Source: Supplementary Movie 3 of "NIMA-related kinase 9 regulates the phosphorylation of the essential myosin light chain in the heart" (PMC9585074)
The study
The authors look for kinases that act on ELC and use zebrafish embryos to test whether the kinase and ELC phosphorylation work together in heart function.

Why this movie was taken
It belongs to a genetic sensitizing test in lazy susan (laz m647), a line carrying a truncated ELC that lacks its carboxy-terminal phosphorylation site. Heterozygous embryos (laz m647/+) were injected at the one-cell stage with a low dose of antisense morpholino against nek9 (LD NEK9) or against integrin-linked kinase (LD ILK, a comparison target considered independent of ELC). Anaesthetised living embryos, 72 hours post fertilization, transmitted light, no fluorescent marker. Labelled clips appear to follow one another: the first frame is labelled laz(m647/m647), the last laz(m647/+) LD ILK; the order between is not known. Original recordings lasted about 10 s; many frames in the file are repeats. No running clock or scale bar is visible in the first and last frames, and the playback speed is not stated.

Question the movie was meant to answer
How do the heart's shape and beating compare between these genotypes and injections?

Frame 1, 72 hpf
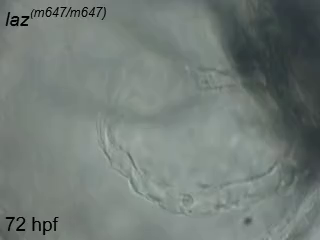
This is the two-chambered heart of a living zebrafish embryo at 72 hpf. Blood passes from the atrium through the atrioventricular canal to the ventricle and then the outflow tract. Each chamber has a thin myocardial wall lined by endocardium. Contraction comes from myosin heads pulling on actin. The essential light chain (ELC) wraps the myosin lever arm and stiffens it, so ELC and its phosphorylation can tune force, downstream of the electrical signal that starts each beat.

This embryo is homozygous for laz m647, so its ELC lacks the carboxy-terminal phosphorylation site. In earlier work such hearts assembled sarcomeres but contracted poorly. It serves as the severe reference. The test is whether heterozygotes, with one normal copy, slide toward this state when NEK9 is slightly reduced, but not when ILK is. That would suggest NEK9 and ELC act in one pathway.

Here the mutant has built a chamber with a continuous curved wall. Inner and outer contours are separated along much of its length, probably endocardium and myocardium. The lumen looks wide, with no dense mass of blood cells, and the clear space around the heart may be pericardial fluid, perhaps oedema. Chamber identity is uncertain in this view, and a single frame cannot show whether the wall is contracting.

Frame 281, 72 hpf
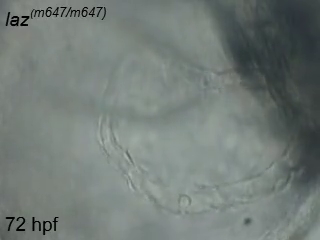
The mutant heart beats regularly but its larger chamber hardly contracts: about nine beats pass in this interval, and in each the whole curved wall draws in and springs back by only a few per cent of the chamber's width. Inner and outer layers move together, so the lumen stays wide throughout. Truncated ELC therefore permits rhythmic cross-bridge cycling and relaxation, but the shortening is very small. Some of this motion could also be pull from the neighbouring chamber, since the narrow connection beside it shifts with every beat.

The rounded arc that appears in the lumen late in the interval is not a contraction. It comes and goes over more than one beat while the regular wall motion continues, and the lodged cell darkens and the wall contours change at the same time, so the focal plane has dipped to a deeper wall or fold.

The layers remain separated, with a round cell lodged between them. No dense stream of blood cells crosses the lumen, which fits poor ejection but could also reflect few cells in this plane.

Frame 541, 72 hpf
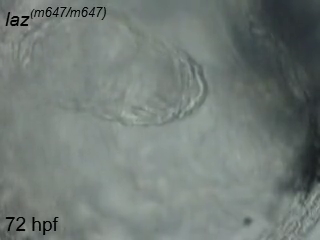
The focal plane moves from the larger chamber into its neighbour, so the larger chamber has not collapsed; its wall simply blurs. The newly sharp chamber is probably the ventricle: it ends in a compact, rounded tip, and its wall shows several closely spaced contours, probably myocardium and endocardium seen at different depths. The thin-walled chamber whose wall rocked with each beat would then be the atrium.

Once in focus, the presumed ventricle is followed through four or five beats and keeps almost the same outline. Its rounded end shifts by only 2–3% of the chamber's height each time, in step with the heart's rhythm, and its lumen stays open. That fits an ELC-deficient ventricle generating too little force to shorten against its load; poor ventricular contraction has been reported in laz mutants. The regular small shift could be a feeble contraction or a passive tug from the atrium, and the wall motion alone does not separate them. The beat itself persists, so the heart's rhythm is not what has failed. The wall looks continuous and shaped, which points to weak pumping rather than failed chamber formation.

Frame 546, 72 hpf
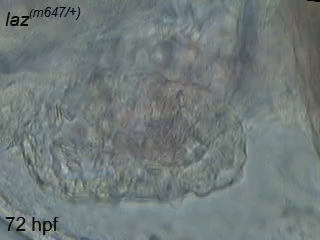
This is a different embryo, a heterozygote with one normal ELC copy and no morpholino named on its label, so the change is between genotypes, not recovery of the mutant heart. It is presumably the baseline for the injected heterozygotes. Its chamber encloses a dense mass of blood cells, tinted by haemoglobin, where the homozygote's lumen looked pale and empty. Blood is therefore reaching this heart, as expected if normal ELC supports enough force to keep blood circulating.

The myocardial wall also looks thicker and more cellular, with small bulges on its outer surface that are probably individual cardiomyocytes or early epicardial cells. Contraction thickens the wall, so this could partly reflect the phase of the beat; focal plane and magnification may differ too. Beating cannot be judged from this one moment.

Clear fluid surrounds this heart as well, so clear space alone was weak evidence for oedema in the mutant.

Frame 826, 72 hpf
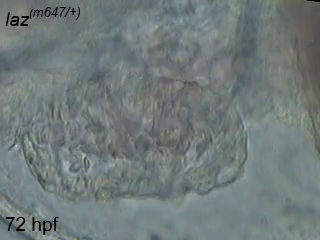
The heterozygote's heart is beating strongly: over about thirteen beats its thick-walled chamber, probably the ventricle, fills and empties again and again. When relaxed, it is longer, with a thinner, smoother wall and blood cells spread almost to the inner lining. When contracted, as now, its free end has drawn in so that the chamber is roughly 15% shorter, the wall is thicker and puckered, and the blood mass is crowded into a smaller area, though some of that blood may lie in the overlapping atrium. Muscle keeps its volume, so shortening cardiomyocytes thicken the wall inward.

Within one beat the sequence is clear: the ventricle fills abruptly, then shortens more gradually. Blood cells reappear beside it as it contracts, probably in the atrium, where little blood was visible when the ventricle was full. This alternation fits atrial refilling during ventricular systole. One normal ELC copy thus supports clear shortening, unlike the mutant's nearly fixed ventricle. The cycle is also shorter than the mutant's, about three beats here for every two there if both clips play at the same speed.

The thick wall first seen in this embryo was largely a contracted phase, not simply more muscle.

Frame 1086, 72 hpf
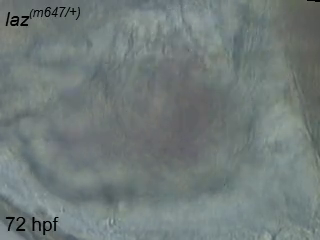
The heterozygote's two chambers trade blood back and forth with every beat, about twelve times in this interval. Focus moves from the ventricle into the overlapping, thin-walled atrium, so the fading ventricular wall is optical. In each cycle the atrium becomes a rounded sac packed with blood cells while the ventricle beside it is pale, probably near-emptied. Blood then darkens the ventricle as the atrial outline becomes indistinct, and the atrium refills as the ventricle pales again. In the current frame the atrium has just been full and blood is once more spreading into the ventricle.

This reciprocal pattern fits atrial contraction driving blood through the atrioventricular canal, then atrial refilling while the ventricle ejects. It strengthens the earlier inference of alternating chambers, and suggests one normal ELC copy supports effective pumping in both, unlike the homozygote's pale, poorly moving heart. The beat stays regular, at the same cycle length as before. Valve leaflets and backflow cannot be resolved.

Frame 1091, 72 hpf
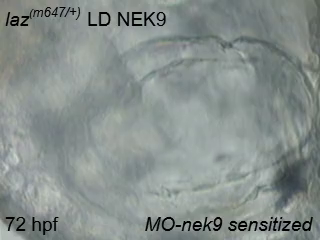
This is a third embryo, again with one normal ELC copy but now with NEK9 partly reduced by morpholino, and its heart looks more like the homozygous mutant's than the uninjected heterozygote's. A wide, pale lumen holds no dense mass of blood cells, and thin inner and outer contours run apart along both sides, probably endocardium and myocardium with matrix between, or overlapping chambers. The outer contour pinches in at one notch, perhaps a chamber boundary.

If NEK9 phosphorylates ELC, lowering it would leave even the normal ELC copy under-phosphorylated, weakening force and letting chambers stay distended and poorly perfused. That remains a guess: the uninjected ventricle also went pale after ejection, though its neighbouring atrium was then full of blood, and no such filled chamber is evident here. Focal plane may also matter. The heart has formed enclosed walls, but one moment cannot show whether they contract. The dark branched cell beside it is probably a melanophore, unrelated to pumping.

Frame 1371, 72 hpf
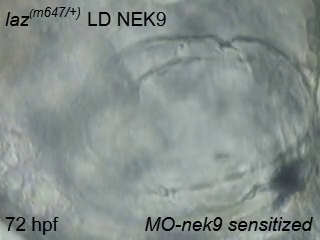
The heart with partly reduced NEK9 is beating regularly and this chamber contracts vigorously: in each of about nine beats its walls draw inward on both sides, then return to almost the same open shape, as now. The inward stroke is brief and the open pose fills more than half of each cycle, so the wide lumen seen earlier was a relaxed phase, not standstill. The inner contour moves about twice as far as the outer one, widening the space between them, as expected if shortening thickens the wall and pushes the endocardium and matrix inward. The lumen loses about a third of its height.

That stroke is far larger than the few per cent seen in the homozygote's large chamber. Yet the lumen stays pale, with no blood-cell mass arriving or leaving, unlike the uninjected heterozygote. A small dark body vanishes from the plane in each stroke and returns close to the same place, so it is either attached or a cell sloshing without net progress.

The wall on one side of the notch can draw in while the other stays out, which fits a chamber boundary or uneven contraction. Because the mutant's atrium also moved, this motion does not prove the ventricle is working. The cycle is as long as the mutant's and longer than the uninjected heterozygote's. Under-phosphorylated ELC as the cause remains a guess.

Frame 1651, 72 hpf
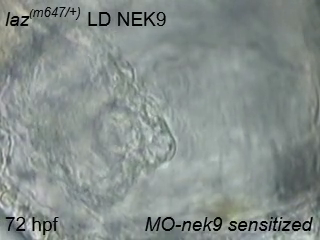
The partly NEK9-depleted heart now appears to divide into a working atrium beside a nearly passive ventricle. The wide, thin-walled chamber makes about four more full strokes before focus shifts to its neighbour, so its disappearance is optical. During this shift two small bodies show in its lumen, probably single blood cells, against the packed blood of the uninjected heart. The neighbour, probably the ventricle, is compact, with a cellular, irregular wall and a blunt tip pointing into the clear space.

Once sharp, this ventricle is followed through four or five beats. It nods as a whole once per beat: tip, inner ring and body all move the same way by several per cent of its height, while the distances between them change much less. One flank near the tip creases at the same moment. That is what a beating atrium tugging on a neighbour would produce, though weak local shortening may add to it. No dense blood mass fills or leaves it. The uninjected heterozygote's ventricle changed length, wall thickness and blood content. With one normal ELC copy present, this suggests that lower NEK9 uncovers a ventricular force defect, perhaps through under-phosphorylated ELC, though phosphorylation is not visible here.

The earlier notch now looks more like a fold in the atrial wall than a chamber boundary.

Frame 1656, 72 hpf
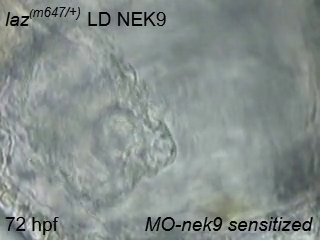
The presumed ventricle still shows no effective contraction with NEK9 partly reduced: it shifts slightly but does not clearly shorten. After holding almost still, its tip and the ring-shaped inner contour behind it move a short way in the same direction. The ring, perhaps the endocardial lining around a small lumen, keeps nearly the same width, and the tip stays about as far from it. A contracting ventricle should instead draw its tip inward, thicken its wall and narrow its lumen, as the uninjected heterozygote's did.

Moving together without narrowing fits passive displacement, probably by the beating atrium, although the atrium is out of focus here. One flank beside the tip becomes slightly more indented, so weak local shortening remains possible; a small focus change could also contribute. No blood-cell mass enters or leaves. This modestly supports the earlier reading of a formed but weak ventricle, without showing whether its ELC is under-phosphorylated.

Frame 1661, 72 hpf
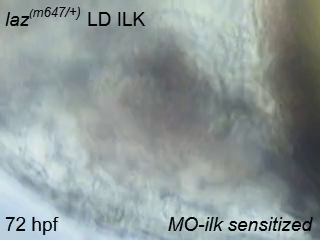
This is a fourth embryo, a heterozygote with ILK rather than NEK9 partly reduced, and its heart appears well supplied with blood. A broad mass tinted by haemoglobin, presumably packed blood cells, occupies the heart region, resembling the uninjected heterozygote and unlike the pale lumens of the homozygote and the NEK9-depleted heart. The embryo's outer surface also lies close to the heart, without the wide clear space seen around the NEK9-depleted ventricle. This would fit less pericardial fluid, though viewing angle and magnification may differ.

ILK sits at integrin adhesions, coupling cardiomyocytes to their matrix; in other zebrafish work, homozygous ILK mutants lose most ventricular pumping, with fractional shortening near 15% against 53% in wild type (PMC6315389). If low-dose ILK loss acts separately from ELC, one normal ELC copy should still sustain pumping, and this blood-filled heart is consistent with that. However, poorly emptying chambers can also hold blood. The walls are too blurred to separate atrium from ventricle, and one moment cannot show contraction.

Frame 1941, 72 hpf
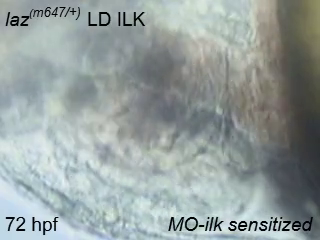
The ILK-reduced heart is pumping steadily, its two chambers trading blood as in the uninjected heterozygote, about ten times in this interval. In each beat blood fills the chamber near the embryo's surface, probably the ventricle, while the space beside the yolk turns pale. Blood then packs that space, presumably the atrium refilling, as the ventricle's tinted area shrinks. The filling step is quick, as expected of an atrial kick, and the emptying takes longer. Now the atrium is full once more, with the ventricle apparently smaller and its wall puckered.

This reciprocal filling makes a merely congested heart unlikely. It contrasts with the pale, passively nodding ventricle after NEK9 reduction and suggests that one normal ELC copy still sustains force when ILK is partly lost. That fits ILK acting apart from ELC, though one embryo cannot establish it, and knockdown is not visible here. The cycle is shorter than in the NEK9-depleted heart but somewhat longer than in the uninjected heterozygote, if all clips play at the same speed.

A dark patch above the ventricle persists through both phases, so part of the mass I called blood is probably pigment or overlying tissue. The focus also shifts toward the end, so the ventricle's degree of shortening remains unmeasured.

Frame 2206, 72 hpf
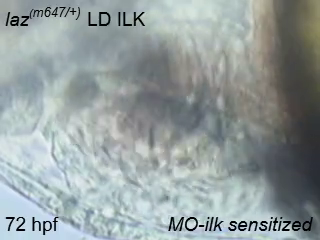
The ILK-reduced ventricle now shows clear emptying and refilling, which the earlier blur left uncertain. In each of about ten beats blood spreads quickly toward its outer margin while the atrium beside the yolk pales. It then retreats more slowly into a narrower band as the atrium darkens, leaving a broad pale layer between blood and outer contour. That layer is probably thickened myocardium, since shortening cardiomyocytes thicken inward, though some may be overlapping wall or pericardial space. The ridged blood margin in the contracted state could be early trabeculae, folded endocardium or blood cells pressed between them.

In the current frame the ventricle is part-way through emptying: it has just been full, its blood area is shrinking, and the atrium is darkening again as it refills.

The repetition strengthens the contrast with the nearly passive NEK9-depleted ventricle and fits normal ELC function surviving mild ILK loss. The beat keeps the same regular cycle length as earlier in this embryo. It still cannot show that ILK was effectively reduced, and overlapping, partly blurred walls prevent an ejection fraction.

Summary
The embryonic heart moves blood by alternating contraction: the atrium fills the ventricle, which ejects while the atrium refills. Force comes from myosin, whose lever arm is supported by ELC. Every clip is at 72 hpf, so the movie compares four embryos and does not show development. All four hearts beat regularly; what differs is how far the walls move and how much blood they shift. In the first clip (laz homozygote), the wall of the presumed atrium moves only a few per cent, the ventricle 2–3%, and both lumens stay pale. In the second (uninjected heterozygote), the ventricle shortens by roughly 15%, its wall thickens, and blood alternates between the chambers. In the third (LD NEK9), a wide, pale atrium contracts vigorously, losing about a third of its lumen height, beside a compact ventricle that nods as a whole without clearly shortening. In the last (LD ILK), blood again alternates between chambers and the ventricle empties and refills with every beat. One normal ELC copy therefore appears sufficient for pumping until NEK9 is reduced, probably because ELC is then under-phosphorylated, though phosphorylation is not visible here.

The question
The movie answers partly. The homozygote and LD NEK9 hearts share wide, pale atria, little blood and ventricles that barely deform, although the LD NEK9 atrium contracts much more than the homozygote's. The uninjected and LD ILK hearts hold blood and pump it between chambers. Cycle length splits the same way: about 30 and 31 file frames in the homozygote and LD NEK9, against about 21 and 27 in the uninjected and LD ILK hearts. If each clip is a whole 10 s recording, that is roughly 110, 110, 150 and 120 beats per minute, but playback speed is unstated, and temperature and anaesthesia also set rate. This fits a shared NEK9–ELC pathway, with ILK acting separately. However, one embryo per condition, unshown knockdown efficiency, and no visible low-dose NEK9 control in wild type leave genetic interaction unproven. In the paper's other movie, standard nek9 knockdown without a laz label also gives a slower beat than its control, so NEK9 loss can disturb the heart without the laz mutation. Differing views and focal planes prevent a fair comparison of fractional shortening.

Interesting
The ventricle barely deforms in both the homozygote and LD NEK9 hearts, yet the LD NEK9 atrium works strongly. The ventricle may depend more on phosphorylated ELC, or impulses may fail to reach it. Moderately sure of the pattern, unsure of the cause. Calcium imaging with high-speed video would separate failed excitation from weak force; ventricle-specific ELC rescue would test chamber dependence.

The two weak hearts also beat more slowly. Failing circulation might slow the pacemaker indirectly, or the embryos might simply be sicker or more deeply anaesthetised. Low confidence. Rates from many unanaesthetised siblings would test this.

Inner and outer contours stay widely separated in the homozygote and LD NEK9 atria. Weak contraction might leave excess cardiac jelly between endocardium and myocardium; in other zebrafish work, blocking contraction increases atrial matrix relative to heart size (PMC11266798). Overlapping walls could look similar, and the LD NEK9 atrium does contract. Low confidence. Endocardial and myocardial reporters with a hyaluronan sensor would test this.

The LD NEK9 ventricle appears compact around a small ring-shaped contour, and dense blood is missing from the chambers. Poor filling or low shear might limit ventricular growth; alternatively, NEK9 loss might reduce cell division or blood formation. Low confidence. Cardiomyocyte counts, proliferation labelling and a blood-cell reporter would distinguish these.

